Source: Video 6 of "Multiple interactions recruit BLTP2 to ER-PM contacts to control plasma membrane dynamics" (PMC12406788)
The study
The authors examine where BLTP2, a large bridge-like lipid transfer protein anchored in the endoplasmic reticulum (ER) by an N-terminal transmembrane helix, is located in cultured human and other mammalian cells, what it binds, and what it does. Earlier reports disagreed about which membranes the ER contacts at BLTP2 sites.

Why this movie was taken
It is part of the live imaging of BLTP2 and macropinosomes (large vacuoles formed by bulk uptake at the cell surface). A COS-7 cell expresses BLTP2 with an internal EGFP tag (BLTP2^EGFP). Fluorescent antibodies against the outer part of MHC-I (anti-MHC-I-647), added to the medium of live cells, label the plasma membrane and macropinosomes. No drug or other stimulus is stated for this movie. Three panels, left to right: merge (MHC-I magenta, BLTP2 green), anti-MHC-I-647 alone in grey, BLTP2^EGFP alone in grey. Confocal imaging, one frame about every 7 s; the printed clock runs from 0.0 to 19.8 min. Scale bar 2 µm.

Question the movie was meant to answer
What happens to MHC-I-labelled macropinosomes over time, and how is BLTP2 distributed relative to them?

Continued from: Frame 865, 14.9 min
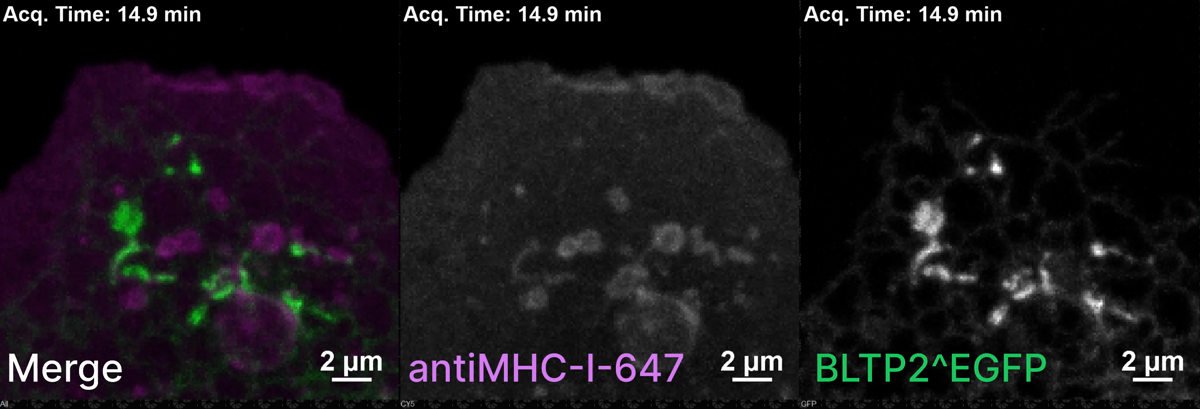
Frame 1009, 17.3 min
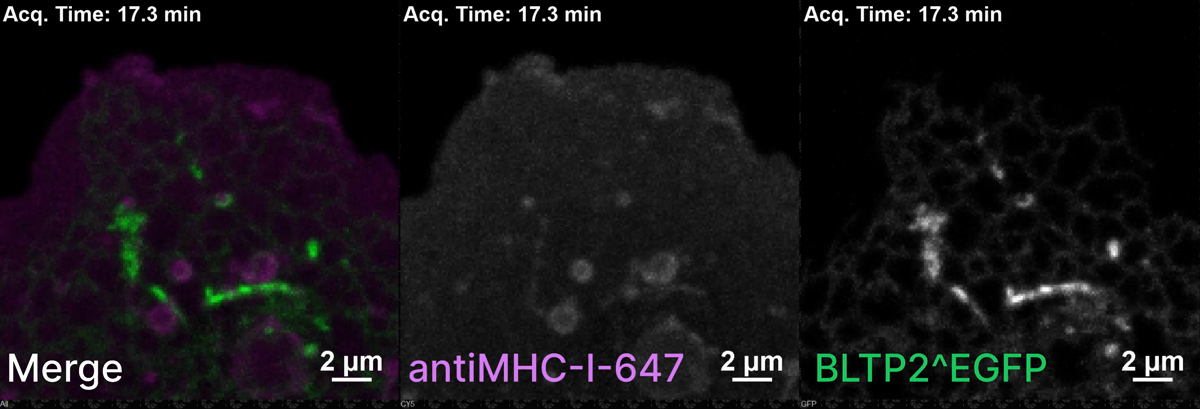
BLTP2-rich contacts now consolidate as more macropinosome membrane collapses. Short BLTP2 strands around the remnant draw together from 15.2 min on the clock into a bent rod by 15.6 min. Beside it, BLTP2 outlines a faint, angular envelope that narrows by 16.8 min, and by 17.3 min a single rod about 5 µm long spans both places, with only weak MHC-I alongside. The envelope was probably a flattening macropinosome whose contacts came together as its area shrank; end-to-end alignment of separate tubules would look the same.

The BLTP2 ball unpacks downward into a column with little MHC-I, which fits clustered tubular remnants better than one compact vesicle. The rod below it separates and thins into a tail beside a still-uncoated round vacuole.

Nearer the margin, a small MHC-I-lined vesicle that had stayed bare since 14.9 min gains a BLTP2 crescent by 17.3 min while becoming smaller, so some uncoated vesicles were probably just not yet competent. Other round ones remain bare. The margin still ruffles, but ER mesh now fills the space the crowded vacuoles left.

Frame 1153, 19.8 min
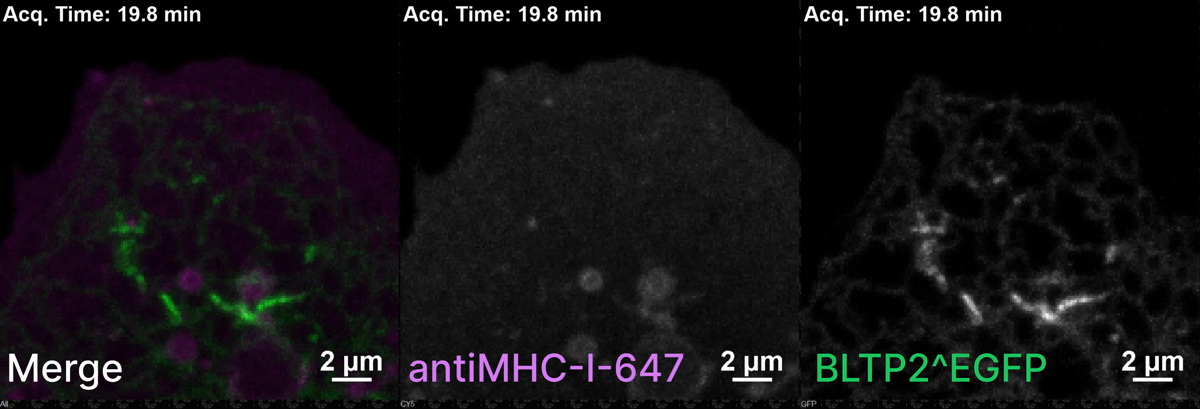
BLTP2 contacts outlast the small macropinosomes they form on, then disperse, while new recruitment begins on another. On the vesicle nearer the margin, the BLTP2 crescent condenses to a dot by 17.7 min on the clock as the MHC-I ring disappears. That dot dims by 18.9 min and is barely distinguishable from ER by 19.8 min. Recruitment, collapse and release therefore probably follow one another within a few minutes on so small a vesicle, though BLTP2's role in the collapse remains untested.

The long rod keeps its length but briefly resolves into two near-parallel lines at 18.6 min before becoming a thin V. This fits ER contacts lining both faces of a flattened remnant that closes further, or two tubules aligning. The BLTP2 column thins and dims, perhaps as its remnants are consumed.

The round MHC-I-lined vacuole above this rod stays bare until about 19.2 min; BLTP2 over it then rises roughly threefold by 19.8 min, before any collapse. It may be the next to reopen onto the plasma membrane, although ER moving across it is possible over so short a time. The vacuole next to it stays bare, so recruitment remains selective to the end. MHC-I-rich folds largely flatten at the margin, and no new macropinosome visibly forms.

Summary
This COS-7 cell turns ruffled plasma membrane into macropinosomes, and BLTP2 in the ER gathers on them one by one, shortly before or while they collapse. At 0.0 min, MHC-I-lined vacuoles already crowd behind the margin, while BLTP2 faintly traces the ER with scattered patches. Until about 4 min, vacuoles move, deform and touch, and nearby ER strands form no bright coats. From about 4.7 min, BLTP2 concentrates on a small vesicle group and forms a crescent on one vesicle, which collapses by 6.2 min. Between 7.8 and 9.8 min, contacts extend into rods along narrowing, MHC-I-poor membrane. Two crowded macropinosomes gain spots, then arcs, before collapsing (10.5 to 12.3 min); two more follow (13.1 to 14.9 min), and another begins to gain BLTP2 after 19.2 min. Some contacts later disperse, while rods remain at 19.8 min. The collapses are probably macropinosomes fusing back with the plasma membrane, as other movies of this study show with a PI(4,5)P2 sensor and a surface dye; the contacts would then be ER to plasma membrane contacts, where BLTP2 is known to act (PMC12270902). Neither fusion nor lipid transfer is visible here.

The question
The movie answers this partly. Many macropinosomes flatten or collapse, and the two large deep ones fuse with each other between 11.0 and 11.3 min. BLTP2 is distributed selectively: absent as a coat from the large vacuoles at 0.0 and 1.3 min, concentrated on small vesicles at 4.7 min, and lying along rods beside a still-bare round vacuole at 9.8 min. The 10.5 to 14.9 min sequences best show recruitment preceding collapse; at 8.6 min, too, BLTP2 marks one end of a body before it tapers. By 19.8 min, rods carry little MHC-I. MHC-I signal falls smoothly by about 70% over the whole field, including the plasma membrane, so bleaching exaggerates its loss. One focal plane cannot establish every fate, and causation is untested.

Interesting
1. Neighbouring macropinosomes recruit BLTP2 at different times, and bare ones acquire it later. Each may become competent when it reopens to the surface and regains PI(4,5)P2. In another movie of this study that lipid returns within one image and BLTP2 follows over one to two minutes; in a third, muscarinic stimulation, which should consume PI(4,5)P2, disperses BLTP2. Selectivity is well supported here, the trigger inferred. A PI(4,5)P2 sensor and a dye added outside this kind of cell would test it.

2. BLTP2 progresses from spots to arcs to straight rods, once appearing as two near-parallel lines (18.6 min). ER may line both faces of a collapsed vacuole, concentrating contacts as its area falls. The sequence is convincing, the geometry uncertain. In another movie, a cell lacking BLTP2 keeps vacuoles that fill with dextran from outside yet stay inflated, so BLTP2 might help open vacuoles collapse. Volume electron microscopy and restoring BLTP2 would test both ideas.

3. Ruffling and macropinosome number decline while ER spreads toward the margin. A burst of uptake may be ending, its membrane returning to the surface and freeing space for ER, or light may be suppressing ruffling. The decline is clear here, but its cause is uncertain. Lower-light imaging and growth factor restimulation would separate these.

